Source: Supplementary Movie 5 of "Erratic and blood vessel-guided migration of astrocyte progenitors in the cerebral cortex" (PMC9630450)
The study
The authors label cells born in the ventricular zone of the mouse cortex by in utero electroporation, then film them in brain slices and living embryos to learn how astrocyte progenitors move.

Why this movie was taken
It is one of the slice recordings made to look at astrocyte progenitors and blood vessels together. Flt1-DsRed embryos, whose vascular endothelial cells express DsRed (shown in magenta), were electroporated at E15 with a plasmid system (rDIO) that gives GFP (green) in astrocyte progenitors and removes it from neurons. Coronal slices, 250 µm thick, were filmed by confocal microscopy one or two days later (the legend and text differ). About 10 focal planes (about 50 µm) are merged per frame. The single panel is a cropped view; the arrow marks one GFP cell. The clock reads h:mm, 00:00 to 11:30, 24 frames, so about 30 min apart. No scale bar is visible in the two frames checked; image orientation is not labelled.

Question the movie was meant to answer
How does the marked GFP cell move over time, and what, if any, is its spatial relation to the blood vessels?

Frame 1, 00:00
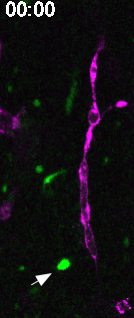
In the late embryonic mouse cortex, ventricular-zone progenitors finish making neurons and begin producing glia, while blood vessels grow through the same tissue. Newborn astrocyte progenitors must leave the germinal zone and spread through the cortical wall. Many neurons climb radial glial fibres, but endothelial cells offer another possible substrate or source of guidance cues. Here DsRed marks the endothelium, and the rDIO plasmids keep GFP in astrocyte-lineage cells while removing it from neurons, so the slice can show whether a progenitor's path has anything to do with a vessel.

At the start, the marked progenitor is compact and rounded, with no leading process resolved, so its direction of travel cannot yet be read. It lies two to three cell-body widths to the side of the vessel's tapering end, without visible contact, although a thin process could be too dim to see. The endothelial cells form a long, narrow vessel that swells into a row of ovals joined by thin bridges. The ovals' bright rims flank a darker core, which could be a lumen or the nuclei of the endothelial cell bodies; a fine side branch ending in a bulb leaves the vessel farther along. Another GFP cell extends a curved process toward this vessel, and a dimmer one is elongated roughly parallel to it. Neither shape proves migration or attachment, and merged focal planes could make cells at different depths look close.

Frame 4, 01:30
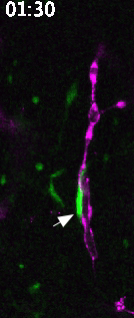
The marked progenitor has left the open tissue and is now travelling along the blood vessel. Within the first half hour it changes from a rounded cell to a wedge whose narrow front meets the vessel wall while its rear still lies to the side. By 01:00 the whole cell is stretched along the wall with its bulky body trailing, and by 01:30 it has moved farther, with a thin process ahead of it following the vessel's contour. The vessel barely shifts, so the cell is moving rather than drifting with the tissue.

The front-first sequence suggests that a leading process gripped the vessel, probably through integrins on its basement membrane, and that actomyosin then drew the body forward. Merged planes cannot prove contact, and an unlabelled radial fibre might run alongside, but the close match to the vessel's shape favours vascular guidance. The neighbouring GFP cell with a curved process extends a second process but stays off the vessel.

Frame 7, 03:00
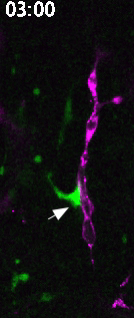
The marked progenitor stops advancing and rocks back and forth beside the vessel wall. By 02:00 its leading process has dwindled to a faint thread, its body has slipped back by about half its length, and a thin process now runs along the vessel from its former rear. Both are almost gone by 02:30, leaving a blunt, short cell. By 03:00 the body has regained the lost ground and broadened into a wedge, with a short tip again pointing in the original direction. Probably the progenitor is testing both ways along the vessel, with protrusive activity switching ends before either front wins.

The neighbouring GFP process reaches the marked cell at 02:00, and their signals are broadly continuous by 03:00. This could be contact between two progenitors, a branch from the marked cell, or overlap in depth; GFP cannot separate these. The earlier view that this neighbour is separate and stays off the vessel is therefore less secure. Contact might have contributed to the pause, but the timing alone cannot show it.

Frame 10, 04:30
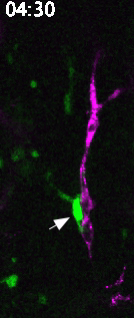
The marked progenitor backs up along the vessel a second time, toward the tapering end near which it began. At 03:30 it reaches both ways at once: a short process overlaps the vessel ahead, while a longer one follows the wall behind. By 04:00 the forward process has largely withdrawn and the body stretches into the rear one. By 04:30 the body has shifted by somewhat more than half its length, compact again behind a short process and close to where it sat at 02:30. This is one more swing about the same stretch of wall rather than a sustained retreat.

This supports the earlier idea of two competing fronts. Probably Rac-driven protrusion persisted at one end while actomyosin pulled the body after it. Swinging both ways without leaving the wall suggests the vessel can hold the cell without fixing its direction.

The endothelium is moving too. A swollen segment beyond the branch, probably an endothelial cell body, has been sliding toward the branch point and joins the swelling there by 04:30, so that end of the vessel is drawing in while the wall beside the marked cell stays put.

At 04:00 a dark gap separates the neighbouring GFP process from the marked cell, favouring a separate cell over a branch, although they appear to touch again by 04:30. Whether that contact prompted the backward swing is unknown.

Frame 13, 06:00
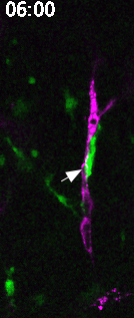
The marked progenitor makes a rapid run along the vessel toward its side branch, moving process first. By 05:00 the process that pointed toward the opposite end at 04:30 is gone, while a thin new one follows the vessel toward the branch and the body barely advances. By 05:30 the body has narrowed and flowed into that process, drawing out a thin tail. By 06:00 it has travelled roughly two of its earlier body lengths, its tip is near the branch and the tail has largely withdrawn.

The cell also passes from one side of the vessel to the other, overlapping the endothelial signal midway. It probably crosses the outer surface, though merged planes hide its depth. Following the vessel while changing sides strengthens the case for a vascular substrate over a parallel radial fibre. Probably adhesion at the new front outlasted adhesion at the rear, which actomyosin contraction then pulled free.

The neighbour stays behind with its own body and processes, settling the earlier doubt: it is a separate cell, not a branch.

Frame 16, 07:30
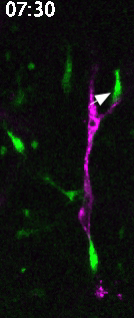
The marked progenitor chooses between two vessel paths at the branch point, then takes the side branch. At 06:30 its body has advanced only a little while it straddles the junction with two processes, one curving around the far side of the main vessel and the other following the branch. By 07:00 the first has gone and the body has narrowed and moved toward the branch behind the second. By 07:30 it has travelled about another cell length. Probably both processes sample the endothelial surface, and the better-anchored or more strongly signalled one wins, as in the earlier swings.

At 07:30 only its rear overlaps the bright part of the branch, while its front points away from that wall. A very faint, blurred strand of DsRed continues past the branch's bright end and curves in the same general direction, about a cell width to the side. The cell may be leaving the vessel, or following an endothelial segment that lies deeper in the slice.

The neighbour's body has also drawn close to the main vessel, and another GFP cell, appearing near the vessel's tapering end at 07:00, reaches that tip by 07:30. Vascular association is therefore probably not unique to the marked cell.

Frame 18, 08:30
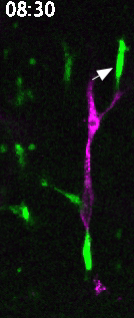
The marked progenitor is moving past the bright end of the side branch, so it advances with most of its body off clearly labelled endothelium. By 08:00 its leading process has lengthened and ends in a small swelling, while the spindle-shaped body still abuts the branch tip. By 08:30 the body has moved forward and stretched into a rod, with a short side protrusion at its front and a thin tail reaching back to the branch. This again looks like protrusion followed by actomyosin-driven pulling, with the tail probably the last adhesion to let go.

The swelling and side protrusion may be probing for a new substrate. The faint endothelial strand beyond the branch runs roughly alongside the cell's path, about a cell width away in these merged planes, so a deeper vessel could still guide it. The straight path could also follow a radial fibre. Departure from the vasculature is therefore not proven.

The neighbour has meanwhile become elongated with its front against the main vessel, and the cell at the tapering end holds there, its front slightly overlapping the tip. Both strengthen the case that vascular contact is shared.

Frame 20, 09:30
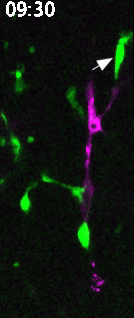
The marked progenitor almost stops and starts to turn. Its body shifts no farther than stationary GFP specks at about the same level, which are slowly carried in that direction, so little of this creep need be active migration. Its front roughens by 09:00 and by 09:30 has become a broad process bent to one side, reaching the edge of the view so that its full length is hidden. Its rear has narrowed and lies just off the branch tip, with no visible link. The progenitor is probably reorienting, either because its adhesion to the branch has weakened or because it is turning toward another substrate; the bend leans toward the side where faint endothelium continues. The branch itself has become thinner and dimmer, by retraction or a change in depth.

The neighbour's front now spreads along the main vessel wall, suggesting that its contact is widening. The cell at the tapering end advances as the bright tip recedes, keeping its front there; it splits that front briefly at 09:00, then draws up its rear into a compact body. A dimmer progenitor travels opposite to the marked cell's recent course, its process nearing the vessel, so these cells share no single direction.

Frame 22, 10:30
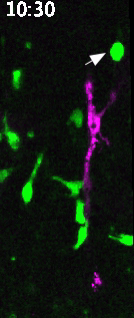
The astrocyte progenitors now appear to be multiplying as well as migrating. The cell at the vessel's tapering end loses its last taper and rounds by 10:00; by 10:30 two bodies lie end to end there, with only a narrow gap between them. No bright cell was beside it at 10:00 to supply the second body, so this is probably a division. Arrival from another depth remains possible, since a third bright cell does come into view at the edge of the field in the same half hour. Both bodies lie close to the endothelium, which has become thin and dim here: one has moved up beside the vessel, while the other reaches its tip with a thin process.

The marked progenitor keeps its front and a faint tail toward the branch at 10:00, then withdraws almost all of both and rounds up in place by 10:30. This could be mitotic rounding, or a pause in which a migrating or stressed cell pulls in its processes; cytoplasmic GFP shows no chromosomes and cannot separate them.

The endothelium extends a fine sprout near the branch point by 10:00, so the vascular substrate itself is still being remodelled.

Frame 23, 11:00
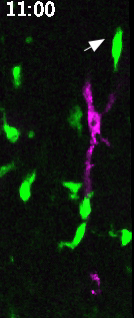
The marked progenitor re-elongates without visibly dividing. Its round body becomes a spindle with a tapered process at each end, one pointing back toward the branch, while its centre barely moves. No second body appears, so the rounding at 10:30 was more likely a withdrawal of processes than mitosis; the cell is rebuilding a bipolar shape, off any clearly labelled vessel.

The pair at the vessel's tapering end behaves more like recent daughters, polarizing in opposite directions. One now overlaps the thinned end of the vessel and sends a short process over it. The other pushes a bent process away from the vessel, the thin link across the gap is lost and the gap widens. If they are sisters, division did not fix a shared relationship to the endothelium.

The branched progenitor beside the main vessel shortens its long process and withdraws its front from the wall, so vascular contact appears reversible. From the opposite side, the progenitor that came into view at 10:30 stretches a long, thin process toward the vessel's fading tail.

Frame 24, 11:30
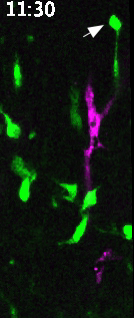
The marked progenitor resumes its advance after the stall, yet keeps or remakes a connection back toward the vessel. Its body moves about one cell length farther from the branch, well beyond the slow drift of the tissue, and rounds up, while its rear process becomes a long thread whose faint end nearly reaches the branch tip. That end lies closer to the branch than the cell's rear did at 11:00, so the process has probably extended as well as been drawn out, unless an earlier thread was too thin to see. The swelling along the thread is probably cytoplasm lagging behind the body; a small second cell is possible, but no separation shows.

The two presumed daughters are again joined or overlapping by a thin process, so they have not simply drifted apart. One stays on the thinned end of the vessel, and a dimmer progenitor elongates parallel to the main vessel.

Across the movie, the marked cell joins the labelled endothelium, swings both ways along it, follows it and then passes its bright end, consistent with the vessel being a reversible guide rather than an obligatory track. The faint strand beyond the branch means that complete departure from the vasculature is not proven.

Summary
Astrocyte progenitors move by extending a process and drawing the cell body after it, and here the endothelium appears to serve as one possible substrate. The marked progenitor starts rounded and off the vessel (00:00), joins its wall process-first and follows it (00:30–01:30), then rocks back and forth by about half a body length or slightly more over one stretch of wall (02:00–04:30). It next runs quickly to the branch point, changing sides of the vessel on the way (05:00–06:00), probes two paths and takes the side branch (06:30–07:30). It passes the bright end of the branch (08:00–08:30), almost stops (09:00–10:00), rounds up (10:30), re-elongates without dividing (11:00) and advances trailing a long thread toward the branch (11:30). Probably integrin adhesion at the winning front and actomyosin pulling at the rear drive these steps, but neither was imaged. Other progenitors also approach the endothelium, and one at the tapering end probably divides by 10:30. Meanwhile one end of the labelled vessel draws in toward the branch point and the tapering end thins and dims.

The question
This movie answers the question partly. The marked cell moves intermittently, backs up twice over a short distance (by 02:00 and by 04:30), yet ends far from its start. From about 00:30 to 07:30 its path follows the main vessel and then the side branch, most clearly at 01:30, 04:30, 06:00 and 06:30–07:00. From 08:00 to 11:30 it moves and stalls mostly off clearly labelled endothelium, and its creep from 08:30 to 10:00 is no faster than the drift of stationary specks. A faint strand of DsRed does continue beyond the branch, roughly alongside this later path and about a cell width away, so vascular association is extended but its end is uncertain. Matching the vessel's contour and choosing a branch favour guidance by the vessel. Merged planes cannot prove contact, unlabelled radial fibres remain possible, and one cell without perturbation cannot show that the vessel is required. Unlabelled orientation leaves direction toward the pia unknown.

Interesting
First, the progenitor extends competing processes before backing up (03:30–04:30) and at the branch point (06:30–07:00). This could mean it compares local adhesion or endothelial signals; laminins around vessels are reported to promote migration of oligodendrocyte precursors, another vessel-following glial cell [PMC6934537]. I am confident of the shapes, less of the mechanism. Imaging every few minutes with an F-actin or Rac reporter, with integrin β1 blocked, would test it.

Second, a progenitor that stays with the receding vessel tip from 07:30 apparently divides by 10:30, and the presumed daughters polarize oppositely. Another slice recording from this study shows a similar sequence: a progenitor on a vessel rounds, becomes two-lobed and separates into two cells within about an hour. The vessel could be a proliferative niche. Division is likely; a vascular effect is speculative. A histone reporter, and division rates on and off vessels, would test it.

Third, the endothelium remodels under the progenitors. A swelling beyond the branch, probably an endothelial cell body, slides to the branch point by 04:30, the tapering end thins to a faint remnant from 09:30, and a fine sprout appears at 10:00 and is shorter by 11:30. In the mouse retina and zebrafish, poorly perfused segments regress as endothelial cells migrate out of them [PMC4401640], so an unperfused slice may let vessels regress and change the progenitors' track. The sliding is clear; fading of the tapering end could also be a change in depth, so confidence in regression is low to moderate. Full z-stacks with a basement-membrane label, compared with living embryos, would separate these.

